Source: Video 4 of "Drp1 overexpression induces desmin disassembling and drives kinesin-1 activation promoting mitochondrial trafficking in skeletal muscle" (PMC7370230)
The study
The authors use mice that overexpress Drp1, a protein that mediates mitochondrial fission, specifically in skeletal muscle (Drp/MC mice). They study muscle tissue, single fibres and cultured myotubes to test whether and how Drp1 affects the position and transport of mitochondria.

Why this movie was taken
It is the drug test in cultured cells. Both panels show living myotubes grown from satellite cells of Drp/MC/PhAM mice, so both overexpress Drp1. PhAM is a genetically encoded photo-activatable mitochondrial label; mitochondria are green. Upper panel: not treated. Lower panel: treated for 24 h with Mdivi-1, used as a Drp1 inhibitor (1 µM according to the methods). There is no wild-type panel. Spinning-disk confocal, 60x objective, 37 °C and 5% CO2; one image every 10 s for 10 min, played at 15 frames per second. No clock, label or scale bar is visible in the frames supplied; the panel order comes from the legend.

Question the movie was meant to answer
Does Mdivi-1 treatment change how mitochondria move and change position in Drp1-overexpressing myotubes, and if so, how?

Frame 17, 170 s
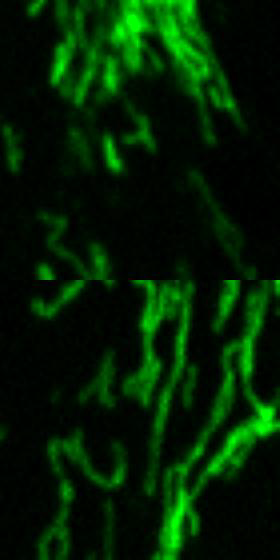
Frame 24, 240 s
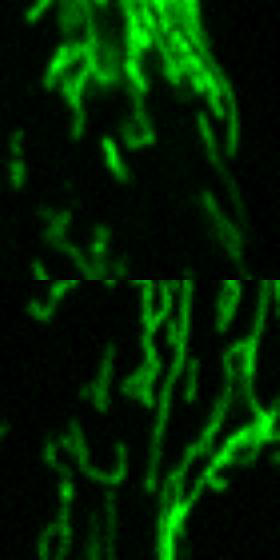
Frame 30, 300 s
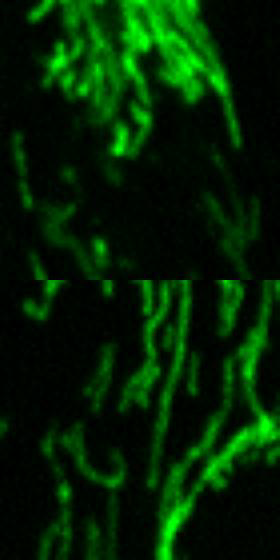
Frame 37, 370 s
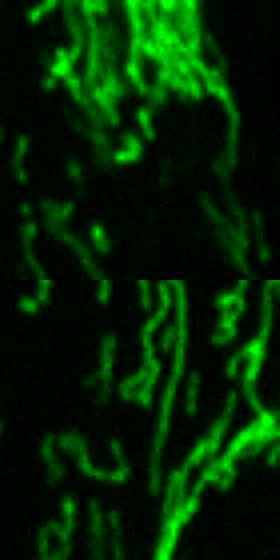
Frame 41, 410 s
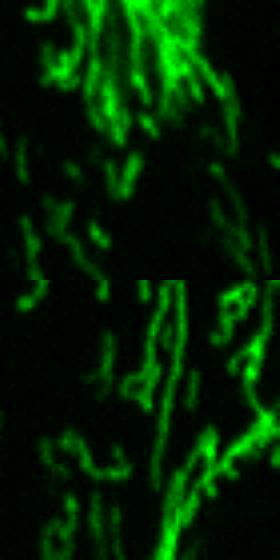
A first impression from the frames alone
The bright rod stays brighter than each partner it touches, which argues against matrix mixing in the apparent fusions. Frames: the rod stays clearly brighter than the former Y through their contacts at 190-210, about 250 and 300-320 s. In the V at 410 s a bright arm meets a dim arm with a sharp step, and at 430 s they separate still unequal. The rod looks shorter and brighter at 260-270 s and longer again by 290-300 s, as foreshortening by tilt would produce, so it need not have lost a piece to the Y. Knowledge: PhAM labels the matrix, so full fusion should let label mix and reduce the step. Inference: many of these partner swaps may be docking, tethering or outer-membrane-only contact rather than fusion followed by Drp1 fission. This would change the reading in Notes 4 and 6.

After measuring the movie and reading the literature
Bright mitochondrion stays brighter than neighbours it touches
In one untreated Drp1-overexpressing muscle cell, a bright rod-shaped mitochondrion stayed clearly brighter than its neighbour in three of four encounters, but brightness alone cannot show whether the two mixed their contents.

The decisive test is missing: no photoconverted label, outer-membrane marker or z-stack exists for this movie. Whether the mitochondria mixed their contents is therefore undecided.

What is seen: one bright rod in one untreated cell meets partners four times. It stays at least 1.5 times brighter in 3 of 4 encounters and 8 of 10 measured contact frames. In the V-shaped encounter the ratio stays at 1.8-2.1 and the dim arm does not brighten. The exception goes against the first reader: at 310-320 s the ratio is only 1.2, and at 330 s the partner's head is as bright as the rod. The first contact is also broken by a gap at 200 s, and the 250 s junction is a ramp.

Does a brightness step exclude mixing? Not alone. Measured the same way with ends trimmed, an isolated wild-type mitochondrion in Video 3 shows internal steps of up to 2.18-fold, at least 1.6 in 6 of 15 frames. The authors mark it as a single mitochondrion. The rod itself reaches 1.75 when isolated. Two simulated tubes sharing one label concentration but 0.45 and 0.30 um wide give a two-fold step. Six of 10 contact-frame junctions lie within the wild-type range. Four do not: 190, 210, 300 and 430 s are sharper, 2.3 to 3.2-fold. These favour separate bodies lying together, as the first reader thought, but separate bodies may be docked or merely overlapping at different depths. My control is also limited: most isolated-rod frames (8 of 10) have milder steps, and the wild-type tail could hide a second mitochondrion.

The foreshortening idea holds better. From 240 to 270 s the rod lost 38% of its length but about 8% of summed brightness, despite clipping, and lengthened again by 280 s. It probably lost no large piece. Tilt and compaction are not separated.

Between-frame brightness is unreliable because display contrast appears stretched frame by frame (inferred).

One example of a lasting step was found in each of the other two myotube movies, Drp/MC in Video 2 and wild type in Video 3. No link to Drp1 or Mdivi-1 is claimed.

The paper measures displacement, velocity, distance and network shape; I found no contact or mixing analysis. Contiguous mitochondria that do not share matrix protein are already described (PMC3981180), and paired label loss and gain has been used to score fusion in muscle (PMC3962456).

Conclusion: apposition or overlap is the likelier reading for most encounters, inferred. What remains is a caution: neither visual joining nor a lasting brightness step should be scored as fusion or non-fusion here.

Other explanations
1. Stable docking, tethering or outer-membrane-only fusion: about 25% for at least one encounter. For: 3 of 4 encounters keep contrast; V dim arm flat; V arms move together at 390-420 s. Against: untested without an outer-membrane marker.
2. Overlap or near-approach at different depth: about 40% for most encounters. For: gap at 200 s, valleys at 190, 210 and 430 s, hazy partners. Against: joint V motion.
3. Full fusion with the step kept by unequal diameter: about 15% for the 250 s U, the V or the 310-320 s contact. For: simulation, continuous ramp at 250 s, similar brightness at 310-330 s. Against: no measurable label loss from the rod by 270 s; V arm does not brighten.
4. Rod lost a piece to the Y at 250-270 s: about 7%. Against: -8% brightness for -38% length, and length recovery before the next contact.
5. Contrast stretching or clipping makes the step: under 5%, as the step is within-frame; but it blocks between-frame tests.

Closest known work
Nearest opened: PMC3981180 (passages): pH flashes spread between contiguous mitochondria without matrix protein exchange; Drp1 disruption increased flash area about 6-fold but paGFP area only about 30%. Same: touching mitochondria need not share matrix protein. Differs: photoactivated label tests it directly; not myotubes. It cites Liu 2009 kiss-and-run as allowing exchange of soluble matrix proteins.
PMC3962456 (opened, passages): mtPAGFP in living mouse skeletal muscle; fusion scored as a sudden fall in one mitochondrion with a rise in the other. Right readout, adult fibres.
PMC3359327: seen only in searches (22, 26), not opened. PMC2771091 (Liu 2009) and PMC3581932 (Huang 2013) could not be opened.
Left as new: no biological mechanism; only a caution about reading brightness steps in this movie.

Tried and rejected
Absolute brightness before and after contacts: rejected because of apparent contrast stretching and clipping at 260-270 s. The integrated rise at 310-330 s (about 86,000-100,000) may include the partner and a hazy neighbour; it is not read as transfer, though it is not excluded.
Untrimmed rod controls (1.9-2.3-fold end to end at 440-450 s) included rounded ends; trimmed values are 1.96 and 1.77, which weakened the control and lowered my confidence.
Width as a thickness measure: rejected, simulated widths differ too little.
Ratio 1.13 at 180 s as convergence: rejected, a clear gap is present.
Long tubules as controls: weak, their tails may leave focus.
Searches gave few close hits; absence from print is not claimed.

